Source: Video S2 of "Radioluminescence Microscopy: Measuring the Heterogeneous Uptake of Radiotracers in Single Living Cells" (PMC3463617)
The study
The authors grow live cells sparsely on a thin CdWO4 scintillator plate, give them a radiotracer, and image the light produced in the plate by beta decay with a highly sensitive camera, to measure radiotracer in individual cells.

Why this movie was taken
It is one of three dynamic experiments with FDG, an 18F-labelled glucose analogue, that differ in what the medium contains. Human breast cancer cells (MDA-MB-231) were deprived of glucose for 1 h; FDG (5 µCi) was then added and stayed in the medium, and imaging began. Unlabelled glucose (25 mM) was added at 2 h. Left: radioluminescence, reporting FDG radioactivity in false colour (no colour scale given). Right: brightfield of the cells. Image pairs were taken every 6 min; the printed clock runs from 0 h to 10 h, although the text says 8 h. Radioluminescence images in the paper are corrected for radioactive decay, so later ones are noisier. A scale bar is drawn without a length (100 µm in the matching figure).

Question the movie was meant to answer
How does the FDG signal at individual cells and in the background change over time, before and after glucose is added?

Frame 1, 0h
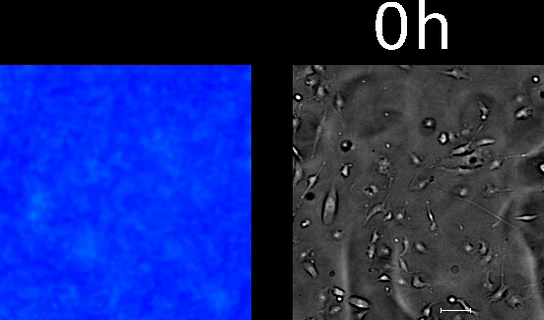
These MDA-MB-231 breast cancer cells are at the very start of FDG uptake, and only the earliest accumulators barely exceed their surroundings. FDG enters cells as glucose does, through facilitative transporters (mainly GLUT1 in this line), and hexokinase phosphorylates it. FDG-6-phosphate cannot continue through glycolysis or recross the membrane, and most cancer cells dephosphorylate it only slowly, so it builds up inside. An hour without glucose has removed the natural competitor for both transporter and hexokinase, and has probably left the cells primed for uptake. Glucose at 2 h will test this: competition should slow further trapping, while tracer already phosphorylated should largely stay, unless dephosphorylation lets it leak out.

For now the radioluminescence is low and nearly even, with a slight excess at the large oval cell on the left and at a lower-left group; FDG in the medium, whose positrons also reach the scintillator, probably supplies much of the rest. In brightfield the cells are sparse and mostly attached, many spindle-shaped with long, thin processes typical of this mesenchymal-like line. Others are compact and bright-edged, and a few look granular and may be stressed or dying, so uptake may differ from cell to cell.

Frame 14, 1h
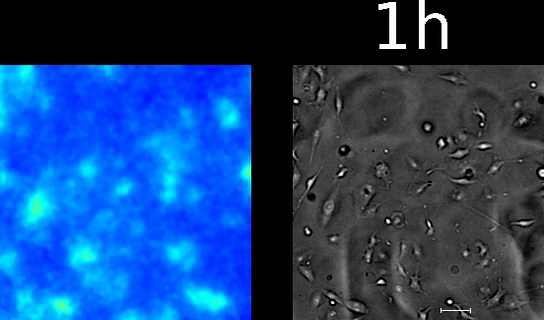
The cells are now trapping FDG faster than they lose it. Foci emerge early in the interval at the same places that later dominate, then climb steadily with no general plateau. Signal in cell-free areas rises too, but only by about a fifth of the gain at the foci, and positrons reaching there from nearby cells could supply some of it. Equilibration of free tracer across the membrane alone would probably level off sooner and give little contrast with the medium, so continued GLUT transport and hexokinase phosphorylation, unopposed by glucose, is the likeliest cause.

Uptake is uneven. The large oval cell on the left and several groups near the lower edge lead, whereas the compact dark-rimmed cell above the central cluster and the spindle cell near the top edge show little signal. Transporter number, hexokinase activity, cell size and viability could all contribute; in clusters, positron range blurs neighbours together, so their signal is shared. The granular cell left of the central cluster overlies a modest focus, so its appearance alone does not mark it as metabolically inactive.

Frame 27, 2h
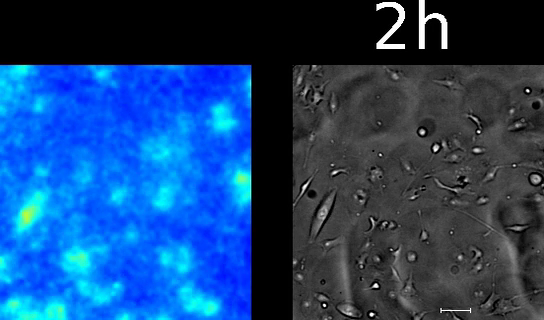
Trapping of FDG continues at the strongest cells until about the time glucose is added, then net accumulation stops and most cells begin to lose tracer. Foci at the left oval cell, the right edge and the lower groups climb to about 2 h. The central cluster, the granular cell beside it and a small lower-right pair had already levelled off some 20 to 30 minutes earlier, so their uptake was nearing balance with loss before any glucose arrived. Glucose at 25 mM, vastly more abundant than tracer FDG, should outcompete it for GLUT and hexokinase almost at once. Competition alone would flatten the curve, so the decline suggests efflux of unphosphorylated FDG through GLUT, perhaps fed by dephosphorylation of FDG-6-phosphate. Signal in cell-free areas also slips a little, but the fading is greatest at cells.

The loss is uneven. The lower-right group drops by nearly half, whereas the left cell and the right-edge cell lose less than a fifth. The left cell meanwhile lengthens from an oval into a sharp-edged spindle, and its focus elongates with it, so the signal really follows that cell. The common displacement of all cells and a one-image, field-wide brightening just after 2 h are probably handling during the addition, not migration or uptake.

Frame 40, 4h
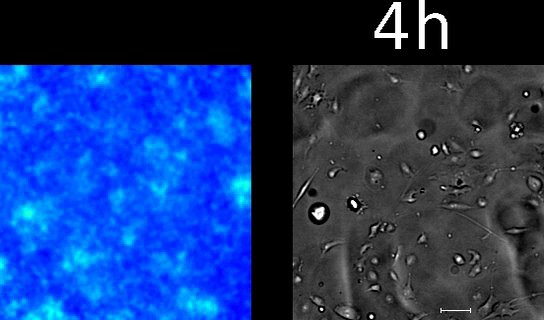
Most cells now lose FDG faster than they trap it, and on average the contrast of the foci falls to about half its peak, with no rebound. With glucose probably still blocking re-uptake and rephosphorylation, gradual loss over nearly 2 h suggests slow dephosphorylation of FDG-6-phosphate followed by exit through GLUT. In mouse breast cancer cells, FDG washes out with or without glucose, and more slowly when the transporter that takes glucose-6-phosphate into the endoplasmic reticulum is silenced (PMC11245458). The cells at the right edge and in the lower groups keep foci, so the loss is partial and uneven.

The left cell behaves differently. It rounds up within one image interval before 3 h, its focus drops to about half over the next half hour, and the remaining signal then holds. Rounding lifts much of the cell off the scintillator, which could account for part of that drop. Mitotic rounding is plausible, but no division is visible and death remains possible.

Two other cells round up later in the interval and bleb, as in apoptosis: one beside the left cell, with little signal, and one at the upper right, whose focus holds past 3 h and then fades as it rounds. Membrane leakage or failing metabolism could add to that cell's loss, but death cannot explain fading in cells that remain attached.

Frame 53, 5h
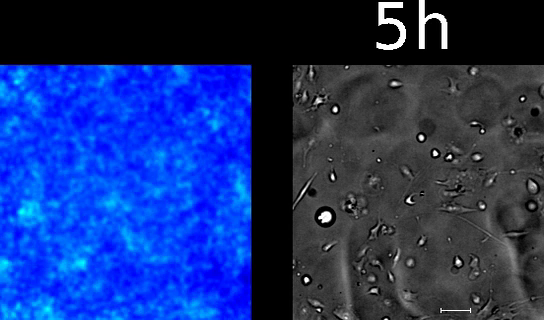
The cells continue to lose FDG, and on average little more than a third of the peak contrast remains. The right-edge focus holds for much of the hour and then weakens, and the lower-right group fades almost to the level of the medium, while the lower-left group keeps a clearer focus. Slow dephosphorylation and exit through GLUT still fit. Under a sixth of the original 18F is left, so noise after decay correction hides small differences.

The left round cell does not follow this decline: its signal stays at about half its peak throughout the interval. Retention of this kind suggests an intact membrane and tracer still in a trapped form. It has stayed round and undivided for over two hours, making ordinary mitosis less likely; arrest is possible, and death with open membrane leakage is now harder to support.

The blebbing cell beside it stays compact until nearly 5 h, then abruptly breaks into a cluster of blebs and dims to granular remains. The upper-right blebbing cell also collapses into dark debris. Both fit apoptosis, probably ending in membrane failure. Another cell near the upper left rounds up, without showing whether it is dividing or detaching.

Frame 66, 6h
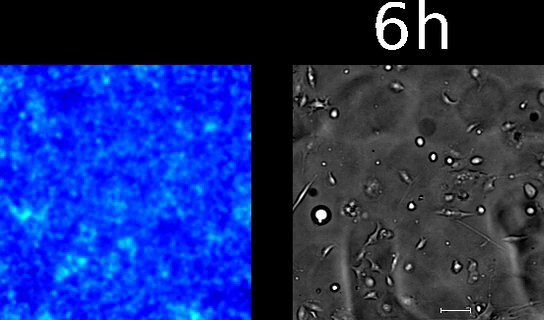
The cells go on losing FDG, more slowly: across the field the foci fall from a little over a third to about a quarter of their peak contrast. This fits continued emptying of a shrinking FDG-6-phosphate pool, perhaps with some re-trapping of the dilute tracer. With less than a tenth of the original 18F left by the end, such a change shows only when several images are taken together. The lower-left group still holds a focus, and the signal at the right edge brightens briefly just after 6 h, now nearer the small round cell below the oval one.

The left round cell is again the exception, keeping about half its peak signal without a clear decline. FDG escapes from it far more slowly than from its neighbours, as it would with little dephosphorylation; conversion to other phosphorylated products, known from other cancer lines (PMC8467898), is another possibility. It stays round and undivided.

The cells keep remodelling without matching FDG changes. A crescent-shaped central cell contracts into a small compact body by about the middle of the interval, and a lower-left round cell shifts roughly a scale bar, more like loose attachment than crawling. Spindle cells in the lower group remain spread, so damage is not universal.

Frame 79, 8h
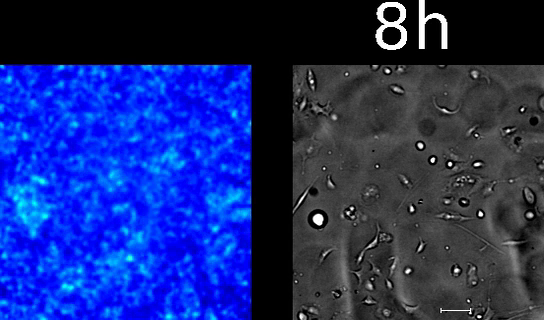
The cells hold a small residue of FDG, on average about a fifth of the peak contrast, with little further loss and no renewed accumulation six hours after glucose was added. The left round cell contributes most: its signal is still about half its own peak and has hardly changed since it rounded up, while weaker signal remains near the small round cell at the right edge and, less reliably, in the lower-left group. The left cell therefore keeps tracer that other cells have lost, probably as FDG-6-phosphate or a further product, behind an intact membrane. With only about a twentieth of the original 18F left, the broader patch around it at 8 h cannot be read as new uptake or leakage.

Cell fates diverge despite this nearly flat signal. The round cell at the upper left gradually loses its bright refractility, and the loose lower-left cell breaks up and dims around 7 h; the second fits death, while the first could also be flattening or changing focus. By contrast, the crescent cell near the top stretches into a longer arc, and a lower-group cell lengthens into a slender spindle, suggesting a working cytoskeleton and adhesion. Low FDG therefore does not mean dead cells. The left cell remains round and undivided.

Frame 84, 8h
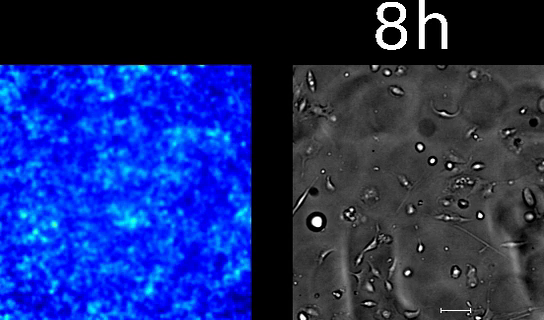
The cells show no resolvable change in FDG over this half hour, so the slow tail continues. The broad patch around the left round cell breaks up within minutes, too fast for a real swing in trapped tracer and consistent with counting noise at about 4% of the original 18F. Averaged over the past hour, however, signal above the surroundings is still centred on that cell and not on its broken-up neighbour, so its retained pool is real even though single images no longer show it reliably. The brighter patch that appears near the centre is not centred on a cell and has no steady build-up, so it should not be read as new uptake. In most other cells any remaining FDG-6-phosphate is close to the detection limit.

Some cells still change shape. Below the central group, a short spindle cell contracts early in the interval into a small bright body with a thin process trailing toward its neighbour, then holds that form. This probably reflects retraction of its attachments, either during movement or early detachment. The left cell stays round and undivided, while the crescent cell and several lower spindles remain spread, again showing that little retained FDG does not mean loss of viability.

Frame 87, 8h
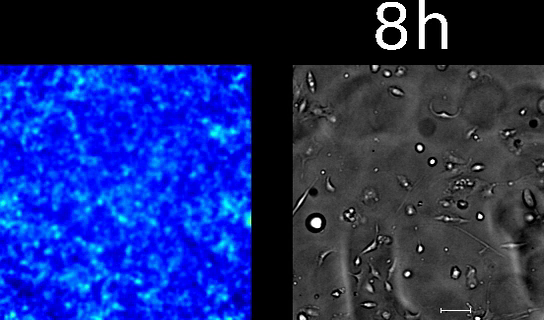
The cells show no resolvable change in FDG, consistent with little remaining above the medium in most of them more than six hours after glucose was added. Signal beside the left round cell lies off it, toward and below the neighbour that broke into blebs. It is seen for about 12 minutes and then weakens, but neighbouring images share data, so this is hardly more than one chance event. The lasting signal of earlier hours was centred on the round cell and absent at the neighbour. The central patch fades too, without a matching cell, and a spot at the right edge is bright mainly in the last image. With under 4% of the original 18F left, none of these is good evidence of renewed trapping or a burst of efflux.

The cells still remodel slightly. In the lower group, the long spindle draws apart into a shorter spindle above and a compact body below, probably two overlapping cells separating or one process retracting; division is not shown. A granular cell near the top edge becomes rounder, suggesting weaker adhesion. The left cell remains round and undivided.

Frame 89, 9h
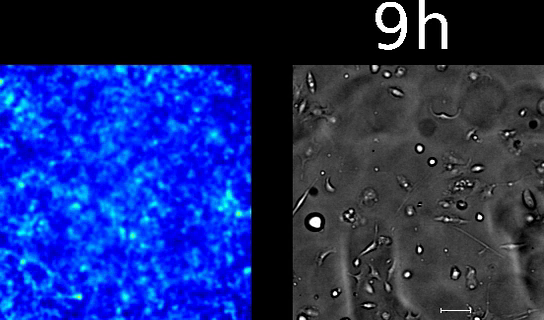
The cells again show no resolvable net change in FDG over these 12 minutes. Weak signal recurs in all three images near the oval cell at the right edge and its small round neighbour, though its peak shifts and varies. Neighbouring images share data, so this recurrence alone proves little; but averages over the past hours also keep some signal near the small round cell, which makes a little retained FDG there plausible. The separate bright spot at the edge of the field in my last note fades, so it was not the start of renewed trapping. The thin curved streaks at the lower left strengthen into the last image and match no cell outline; they are probably individual particle or detector events spread over neighbouring images by averaging, which stand out with about 3% of the original 18F left.

A small irregular cell at the lower left compacts into a bright, round body in the last few minutes, probably retracting its attachments; whether it is detaching or dying is unclear. The left cell remains rounded and undivided, and most other cells keep their shapes.

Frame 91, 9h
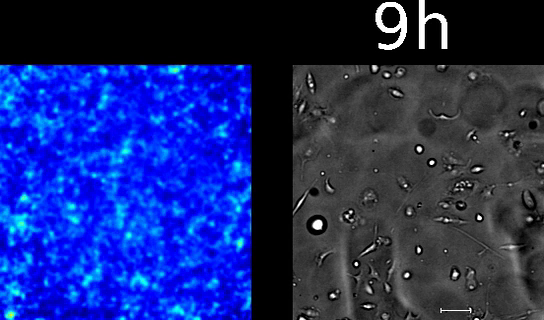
The cells show no resolvable net change in FDG. The right-edge signal lasts another six minutes, then becomes a few weaker patches, the brightest below the oval cell and its round neighbour, so it cannot be pinned to one cell. Signal near the left round cell is first partly toward its broken-up neighbour and then close to the cell itself, and is as strong as at any time in the last hour. Averaged over that hour it stays modestly above the field, so a retained pool there remains likely, sampled by few decays at about 3% of the original 18F. The curved streaks at the lower left weaken in the next image and are nearly gone in the last, as brief particle or detector events shared between neighbouring images would be.

The left cell shifts by several micrometres in the last six minutes and becomes more evenly round while nearby cells stay put, suggesting loose attachment; it remains undivided. The newly compacted lower-left cell loses its smooth, round outline and looks lobed, possibly through blebbing, though death is not established.

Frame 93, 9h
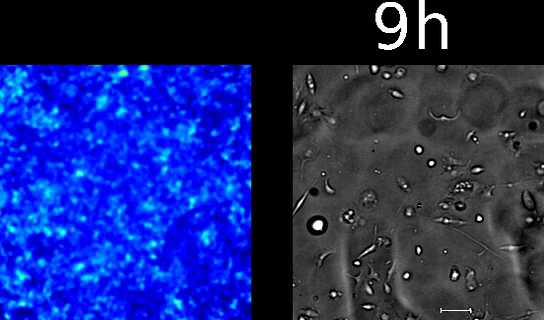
The cells again show no resolvable net change in FDG, as expected if little FDG-6-phosphate remains in most of them more than seven hours after glucose was added. The patch below the right-edge oval cell fades, and the brightest new spot, near the top edge, falls between cells. Weak signal lasts through all three images just below the small oval cell near the top edge, but many spots away from cells also recur from one image to the next. Neighbouring images share data through temporal averaging, so persistence over 6 to 12 minutes is not evidence of retained tracer; only signal that stays with one cell over much longer, as at the left round cell, supports it.

Cell shape changes only slightly. The crescent cell curves a little more deeply but stays spread, and the left cell remains round and undivided.

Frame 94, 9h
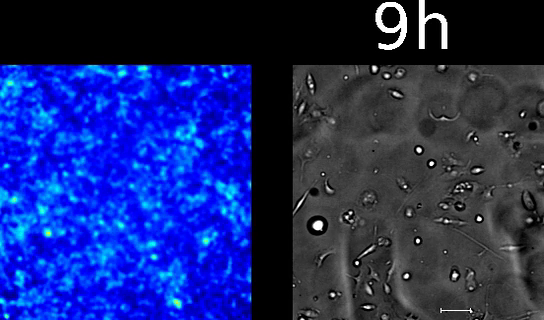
The cells again show no resolvable net change in FDG. The spot near the top edge weakens, and two new bright spots appear, one between the left round cell and its broken-up neighbour but off both, the other in the cell-free area below the lower-right pair. With under 3% of the original 18F left, scattered decays explain this better than renewed trapping, which glucose should still be suppressing. A faint patch stays near the small irregular cell below and to the right of the crescent cell, but it is too weak, and too similar to patches away from cells, to show retained FDG-6-phosphate.

One cell clearly changes: the small oval cell below the central spindle becomes a compact round body and shifts about a quarter of the scale bar upward while its neighbours stay put. Loss of adhesion with cortical contraction is likely; mitotic rounding or early death remains possible. The crescent cell stays spread, and the left cell remains round and undivided.

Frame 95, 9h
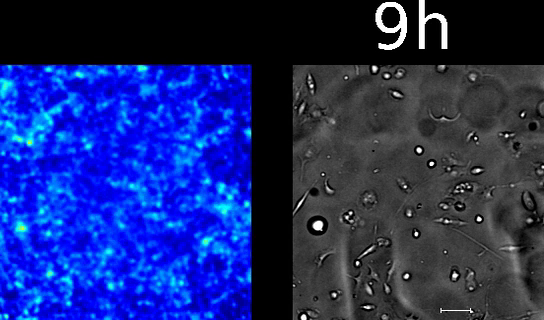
The cells again show no resolvable net change in FDG. Both bright spots from my last note fade. A new one appears on the left round cell, where a retained pool is plausible, but equally bright spots arise off cells, so it does not show renewed trapping. At the upper left a band of signal runs across cells and a nearly cell-free area without following any cell outline; it is probably an individual particle track, not tracer in cells. A weak patch persists just left of and below the right-edge oval cell, as it might around a small retained pool, but another off-cell spot below it is just as persistent, so little retained FDG-6-phosphate can be claimed for that cell.

The small cell below the central spindle moves upward by about another quarter of the scale bar and changes from round to slightly drop-shaped while its neighbours stay put. This fits a weakly attached cell being pulled by a remaining tether or drifting, and makes mitotic rounding less likely. A bright, round cell at the lower-left edge moves farther into view; it had stood there before and slipped mostly out over the last half hour or so, so it is probably loosely attached and drifting. The crescent cell stays spread, and the left cell remains undivided.

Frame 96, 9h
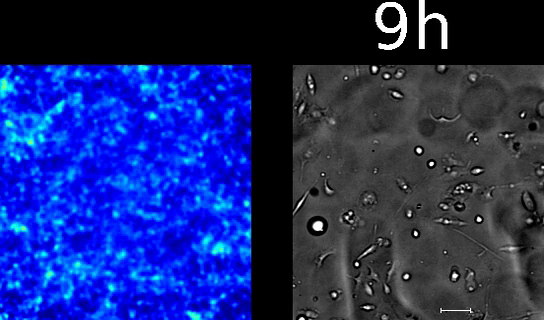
The cells again show no resolvable net change in FDG, as expected if glucose still limits re-trapping and little FDG-6-phosphate remains in most of them. Signal stays on the left round cell, slightly broader and less peaked, in keeping with the small pool it has retained for hours. The band at the upper left is still visible, slightly weaker; successive images share data, so this is the same brief event and not lasting tracer. Signal below the right-edge oval cell weakens, while a patch farther down spreads onto the long, thin spindle cell. That cell has had no steady build-up, and with under 3% of the original 18F left, scattered decays explain this shift better than tracer passing between cells.

Most cells keep their shapes. The bright, round cell at the lower-left edge slips mostly out of view again while its neighbours stay put, as a loosely attached, drifting cell would. The crescent cell stays spread, and the left cell remains undivided.

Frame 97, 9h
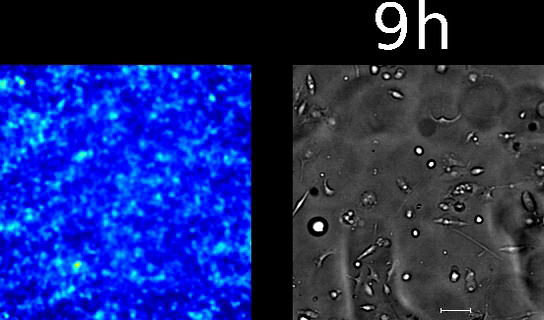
The cells again show no resolvable net change in FDG, which fits a nearly emptied FDG-6-phosphate pool in most of them, with glucose still limiting re-trapping. Signal at the left round cell loses its peak and splits into weaker patches, but summed around the cell it hardly changes, so the small retained pool there is neither strengthened nor refuted. The band at the upper left fades, as a brief particle event would.

New bright spots appear within the lower-left group, near the spindle cell at the upper left, and in a nearly cell-free area above the central group. The lower-left group was among the strongest early accumulators, so a trace of retained tracer there is plausible. Because the off-cell spot is about as prominent, however, scattered decays at under 3% of the original 18F explain all three more simply than renewed trapping.

Most cells hold their shape and place: the crescent cell stays spread, the small cell below the central spindle pauses in its upward drift, and the left cell remains round and undivided.

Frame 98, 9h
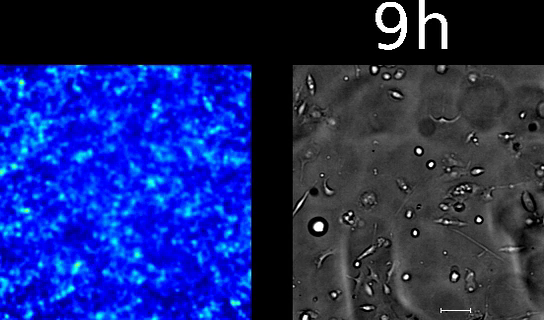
The cells again show no resolvable net change in FDG, consistent with little FDG-6-phosphate left to lose and glucose still limiting re-trapping. The spots in the lower-left group and in the cell-free area above the central group both weaken, so the trace of retained tracer I allowed in the lower-left group gains no support. New bright spots arise above the left round cell but off it, near the left edge, and beside the upper cells of the central group. The central cells were early accumulators, but a single faint spot, not centred on any of them, does not show renewed trapping; scattered decays at under 3% of the original 18F explain it as well.

The bright, round cell at the lower-left edge appears to edge partly back into view while its neighbours stay put, as a loosely attached cell could. The crescent cell stays spread, the small cell below the central spindle holds its place, and the left cell remains round and undivided.

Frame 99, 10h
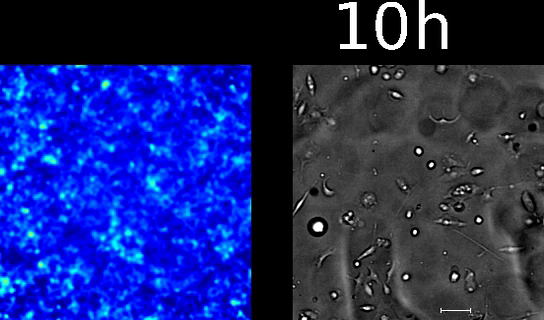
The cells show no resolvable net change in FDG, nearly eight hours after glucose was added. The spot above the left round cell weakens but stays off it, and another appears just below it; averaged over the last hour, signal is still slightly above the field at that cell, so its retained pool probably persists. New signal also arises above the small oval cell near the top edge, at the nearly cell-free lower-left edge, and broadly around the small cell below the central spindle. Signal beside the upper central cells persists, but neighbouring images share data, so this says little. With about 2% of the original 18F left, none of this shows renewed trapping.

The crescent cell curves into a smoother, deeper arc while staying spread, and the small irregular cell below it looks more compact, probably through minor process retraction. The left cell remains round and undivided.

Overall, the cells trapped FDG without glucose, and most lost the greater part of it afterward, the left round cell least. Competition plus dephosphorylation and exit through GLUT explains this best, though the movie tests neither step directly.

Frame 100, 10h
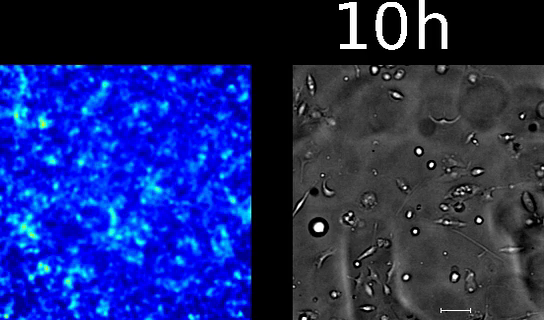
The cells end the movie with no resolvable net change in FDG, as expected if little FDG-6-phosphate remains in most of them and glucose still limits re-trapping. The spots above the small oval cell near the top edge and at the lower-left edge fade. Signal strengthens on the left round cell, among the upper-left cells, and within the lower-left group. An equally bright spot lies off the cells above that group, so scattered decays at about 2% of the original 18F could produce any one of these. Averaged over the last two hours, however, the left round cell and the upper-left cells stay modestly above the field, so small retained pools there are likely. A curved streak beside the two compact bodies below the central spindle sharpens from a fainter one in the last image but follows neither cell; it is probably an individual particle track, perhaps carried over by averaging.

The cells barely change shape. The crescent cell stays spread, the small cell below the central spindle holds its place, and the left cell remains round and undivided.

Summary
Glucose-deprived MDA-MB-231 cells took up FDG, probably through GLUT transporters, and probably trapped it by hexokinase phosphorylation. At 0 h the signal was nearly even, with only a slight excess at the earliest accumulators. Foci rose unevenly to a peak at about 2 h; a few central cells levelled off some 20 to 30 minutes earlier. Once 25 mM glucose was added, most foci faded: average contrast was about half its peak by 4 h, little more than a third by 5.4 h and about a fifth by 7 to 8 h. Competition alone would stop trapping; net loss also requires tracer to leave. FDG-6-phosphate was probably dephosphorylated slowly and left through GLUT, although unphosphorylated FDG or damaged membranes could contribute. The left cell was the exception: its signal halved as it rounded up before 3 h, then held until about 8 h and was still weakly present, on averaging, at the end. By 10 h only about 2% of the original 18F was left, so single late images were unreadable.

Meanwhile some cells rounded, and a few blebbed and broke up. Others stayed spread, including a crescent cell near the top edge that stretched into a long arc, so FDG loss did not require cell death.

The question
The movie answers this well for the direction and timing at cells, less well for the background. Cell foci were barely detectable at 0 h, clear by 1 h and highest at about 2 h, then faded over the following hours, quickly at first and more slowly after 5 h. The cell-free background rose by about a quarter to 2 h and then fell back gradually, a change about a quarter as large as at the foci; positrons from nearby cells may supply much of it. A brief field-wide brightening at the addition is probably handling. From 8.5 h no further trend can be resolved. Without a colour scale the movie gives no absolute amounts. The companion movies help with cause: where no glucose addition is described, foci levelled off at about 2.5 to 4.5 h and still kept about four-fifths of that level near 7 h, so the early fall here is probably due to the glucose. They are different dishes, one field each, so this is not proof.

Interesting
1. Cells lost FDG instead of holding a plateau, so trapping is partly reversible. In the companion movie of washed, preloaded cells, half the contrast was gone in about 1.5 h; blocked re-uptake could therefore be enough, without glucose driving FDG out. The medium's glucose content there is not stated. In mouse breast cancer cells, washout occurs with or without glucose and slows when transport of FDG-6-phosphate into the endoplasmic reticulum is reduced (PMC11245458). I am confident of the loss, only moderately of its route. Chromatography of FDG and FDG-6-phosphate in cells, plus washout with and without glucose or a GLUT inhibitor, would separate these.

2. The left oval cell lengthened, rounded within minutes, never visibly divided, and kept about half its peak signal for five hours while its neighbours emptied. Part of its drop at rounding may be lifting off the scintillator. Lasting retention argues for an intact membrane; low phosphatase activity or conversion to other phosphorylated products, which in other cancer lines goes with reduced efflux (PMC8467898), could explain it. The retention is clear to about 8 h and weaker afterward; its cause is a guess. Membrane-integrity, chromatin and caspase reporters with radioluminescence could test it.

3. Rounding and apparent death affected some cells while neighbours stayed spread. Deprivation, radiation, handling or prior damage could contribute; confidence in any one is low. Matched cultures without FDG, without deprivation, or with decayed FDG would help.

